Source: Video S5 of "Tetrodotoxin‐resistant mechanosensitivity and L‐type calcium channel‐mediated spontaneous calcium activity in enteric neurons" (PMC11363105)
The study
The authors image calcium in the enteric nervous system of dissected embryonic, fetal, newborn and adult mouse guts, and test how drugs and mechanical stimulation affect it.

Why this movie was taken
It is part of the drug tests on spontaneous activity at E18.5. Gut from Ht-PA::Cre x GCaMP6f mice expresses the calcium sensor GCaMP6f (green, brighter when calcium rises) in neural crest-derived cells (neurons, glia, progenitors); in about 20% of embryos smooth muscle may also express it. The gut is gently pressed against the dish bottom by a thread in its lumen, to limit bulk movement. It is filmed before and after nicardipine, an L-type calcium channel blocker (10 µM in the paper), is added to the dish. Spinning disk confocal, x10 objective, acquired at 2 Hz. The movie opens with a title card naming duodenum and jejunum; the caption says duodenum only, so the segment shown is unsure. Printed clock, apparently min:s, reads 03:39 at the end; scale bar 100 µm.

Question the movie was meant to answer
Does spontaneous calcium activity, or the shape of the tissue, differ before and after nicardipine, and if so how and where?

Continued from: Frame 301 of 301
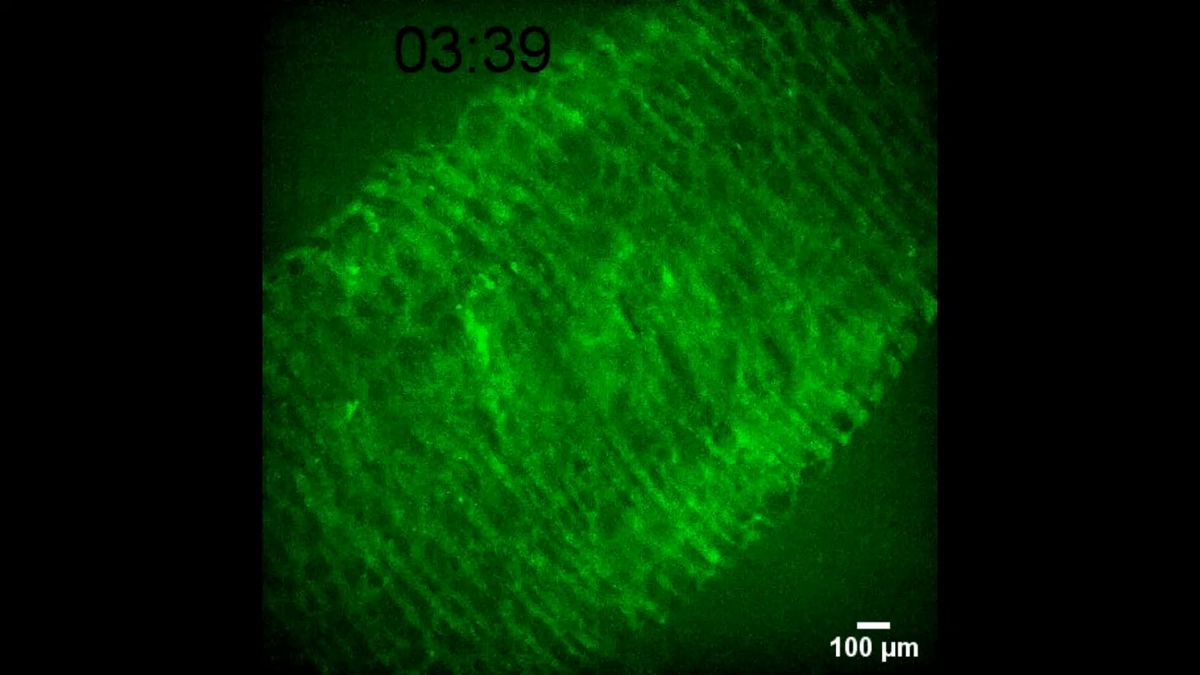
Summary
The fetal small intestine contains a network of crest-derived neurons, glia and progenitors, grouped in cords that run around the gut and join across unlabelled gaps. GCaMP6f reports calcium in these cells, and possibly in muscle. The local, uncoordinated sparks seen here match those reported when this cross labels crest cells; mesenchymal labelling gives spreading waves instead (PMC11458798).

Before nicardipine (to 01:39), single cells and small groups raised calcium out of step, a new transient beginning somewhere about every two seconds. A marginal group peaked at 00:33, a cell in a cord at 00:24, another marginal group around 01:00, and a mid-wall cell revealed branched processes from 01:31. Nothing visibly spread between sites.

After the 10 µM nicardipine card, the same stretch of wall kept its cords and glow from 02:00 to 03:39, but only a handful of mostly small or weak transients appeared, for example at 02:03 and 02:46. L-type entry may therefore support most transients, while the resting signal and a few cells persist without it.

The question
Activity clearly differs. Before the drug, dozens of transients were scattered through mid-wall and near both margins; afterwards very few remained, and most sites followed into the second recording were silent. One site near a margin was still weakly active. Comparably sharp texture makes defocus an unlikely cause, and most baseline transients would still have been detectable against the brighter glow. The onset rate was steady from 00:20 to 01:39, so fast rundown is unlikely, and in the authors' veratridine movie (Video S2) transients continue after that drug is added, so adding a drug does not in itself silence the network. Slow rundown over the unfilmed gap cannot be excluded without vehicle or washout, and the responding cell type is unknown.

Shape changes little. The gut spread smoothly by about 1% before the drug, had slid about 220 µm along its axis and was 1.5-2% larger when filming resumed, then stayed fixed. This may be relaxation or continued settling. No constriction formed in either period, so an effect on contraction is not tested.

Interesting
1. Fewer than half of the compact bright cells that stood out at the end of the baseline still did at 02:00. Cells with sustained calcium might depend on L-type entry. Confidence is low, because half of those bright at 00:00 had already dimmed before the drug and a small focus change is possible. Z-stacks, a vehicle control and a calcium-insensitive marker would test this.

2. Baseline transients lasted from about 4 to 40 seconds, and the companion 2-APB movie (Video S4) also becomes quiet. Voltage-gated entry and store-linked calcium may therefore act in series, or both drugs may act broadly. Confidence is moderate that events were local, low on mechanism and cell type. Full-rate traces, neuron- or glia-restricted GCaMP, and selective store depletion would separate these.

3. Transients occurred without visible contraction, while the wall crept outward by micrometres. Phasic stretch need not trigger each one, but slow stretch might raise baseline activity, since both the creep and most transients were gone after the drug. Confidence is low. Holding the gut at fixed width, or stopping contraction with a myosin inhibitor that spares L-type channels, would tell whether nicardipine acts directly.

